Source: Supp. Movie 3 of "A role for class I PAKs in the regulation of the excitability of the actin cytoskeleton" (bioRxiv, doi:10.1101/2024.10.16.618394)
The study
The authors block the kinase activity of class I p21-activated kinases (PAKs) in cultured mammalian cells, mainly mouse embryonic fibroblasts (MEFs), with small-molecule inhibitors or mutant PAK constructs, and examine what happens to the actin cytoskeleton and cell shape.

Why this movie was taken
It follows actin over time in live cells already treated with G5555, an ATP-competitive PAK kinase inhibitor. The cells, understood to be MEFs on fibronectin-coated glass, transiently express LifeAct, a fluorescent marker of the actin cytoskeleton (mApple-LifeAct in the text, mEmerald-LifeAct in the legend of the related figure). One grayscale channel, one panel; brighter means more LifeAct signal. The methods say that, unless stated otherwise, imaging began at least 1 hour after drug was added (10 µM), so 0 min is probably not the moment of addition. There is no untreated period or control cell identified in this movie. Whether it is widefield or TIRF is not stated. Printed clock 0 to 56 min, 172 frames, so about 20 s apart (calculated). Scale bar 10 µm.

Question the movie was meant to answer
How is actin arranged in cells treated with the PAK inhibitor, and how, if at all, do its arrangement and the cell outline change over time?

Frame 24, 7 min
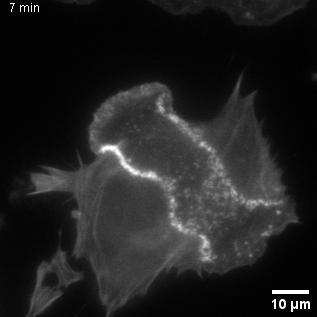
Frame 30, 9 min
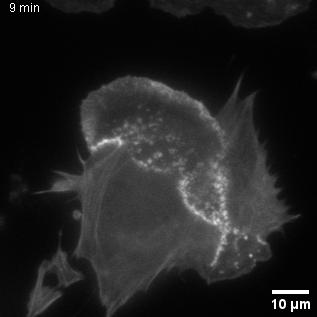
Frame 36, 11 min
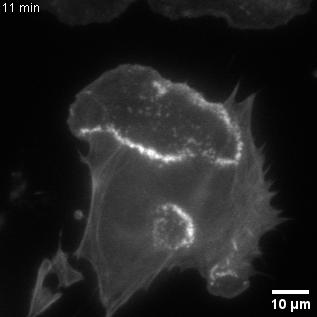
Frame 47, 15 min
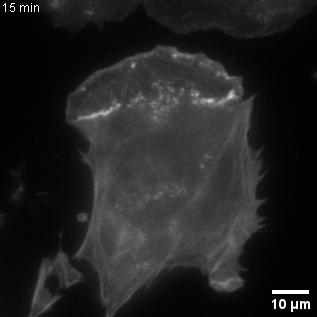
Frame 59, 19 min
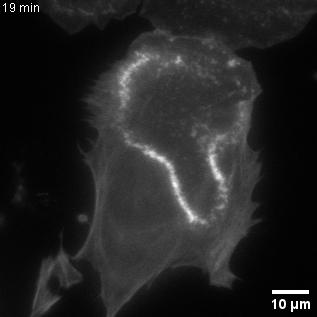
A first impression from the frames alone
New active patches appear just after active cortex is lost elsewhere. Frames: the new ring (about 11 min) appears as the lower corridor breaks and withdraws. At about 15 min, when the cap is near its smallest and the ring has collapsed, several faint punctate patches light up at separate places in quiet cortex, and one grows into a large domain. Inference: shrinking domains may release a shared, limited regulator or lower a global inhibitor, bringing distant cortex to threshold. That would couple the whole cell and might explain why active area is traded rather than simply lost. Chance timing is possible with only two episodes.

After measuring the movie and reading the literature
New actin patches ignite when overall activity bottoms
In one burst in one drug-treated cell, new actin patches lit up within about a minute as actin-wave activity reached its lowest point in the movie, but most other losses of activity brought no new patches and no whole-cell coupling is shown.

The test this claim needs, ignition rate against active area over many bursts and cells, cannot be run on one clear burst, and what can be counted leans against it: separate new patches follow only 1 of 7 epochs of strong activity loss. The cause is therefore untested.

The cell, already treated with a PAK inhibitor, carries domains bordered by bright actin bands. The first reader proposed that losing active cortex in one place lets patches ignite elsewhere, through a shared limited regulator.

Of the two episodes, the first fails. The ring appears at frame 33 about 1.5 um from the tip of the withdrawing corridor, with a spot and haze in that gap one frame earlier. Activity is then at the movie's 60th percentile. This is budding beside a front, and it is the ring the authors show in Fig. 3C.

The second is real. As the ring collapses and the cap thins, my activity proxy drops from 1932 to 1363 in two frames, the lowest of 172. Within about a minute puncta rise at three clear places and one weak one; one opens into a ring and takes over a large part of the cell. Focus is steady. But the plume had been growing from the ring's top since about frame 43, before most of the fall, and two other patches lie beside the dying ring. Only the seed of the new domain looks separate, about 9 um away by eye, and automated distances of 0-2.3 um did not confirm it.

I favour local recovery of an excitable cortex: three sites had been active about 1.3, 2.5-3 and 4 min earlier. Fibroblast circular dorsal ruffles recover in as little as a minute, a succeeding ruffle forms only after its predecessor closes or decays, and their dynamics are attributed to a limited resource (PMC4289068). So the reader's idea is partly anticipated. Recovery is not clean either: other vacated cortex stayed quiet.

Other movies do not settle it. Movies 2 and 4 look loosely similar by eye; Movie 7 (long shrinkage, no new patch in the body) and Movie 5 (ignition with no earlier loss) speak against. None was measured.

The paper neither plots active area nor times ignitions; its montage stops just before the second burst.

What is left as new is one multi-site burst at an activity minimum. To decide: extinguish one domain locally and ask whether never-active cortex, far from any front, ignites sooner than in untouched cells.

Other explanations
(a) Shared limited component or falling global inhibitor (the first reader's idea): about 20%. For: the main burst coincides with the single lowest activity and largest loss in the movie; a limited resource is an accepted idea for fibroblast ruffles. Against: separate ignition after only 1 of 7 loss epochs; the first ring arose at ordinary activity; the second-lowest dip (about 2157-2212, frames 128-131) gave none, although far above 1363; the plume began before most of the fall; Movies 5 and 7. Untested: ignition rate against activity needs more bursts and cells.
(b) Fast, faint spread of the dying ring's own wave, below LifeAct detection, reaching plume, R, L and seed: about 15%. For: three of the four patches lie beside the ring; the plume's visible end moves tens of px in a few frames; the automated seed distance does not exclude contact. Against: by the eye distance the seed would need about 27 um/min, while its own ring later widens only a few um/min (by eye).
(c) Coincidence: about 8%.
(d) Focus, bleaching or display artefact: under 2%; debris sharpness is steady and the seed becomes a durable domain.

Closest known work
Nearest: PMC4289068 (opened), circular dorsal ruffles on fibroblasts. Same: ring waves start from points, collapse and recur (recovery as short as one minute, longer after larger rings); a succeeding ring forms only once the preceding one closed or decayed; dynamics on irregular cells attributed to a limited resource scaling with wave area. Left as new: one burst of near-simultaneous patches at several places at the activity minimum, in PAK-inhibited cortex. PMC5481797 (opened): mass-conserving bistable front model of the same structures; passages seen do not test remote ignition. PMC12273633 (opened): published version of the source. PMC3199247 and PMC6413885 (not opened, abstracts only): patch and wave transitions of excitable networks in Dictyostelium.

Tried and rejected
Whole-movie automatic scan for isolated ignitions: it listed many small puncta inside existing domains and missed the frame-47 seed, which is plain by eye, so it failed its positive control and is not used as a count. First noise estimate used a region crossed by active structure and was discarded. Enclosed domain area was not segmented; the proxy follows bright bands and puncta only. Ignition rate against activity could not be tested with one clear burst. No tests remain possible within the call limit; the other movies were only looked at. Focus jump, drift and repeated frames looked for and not found as a cause.

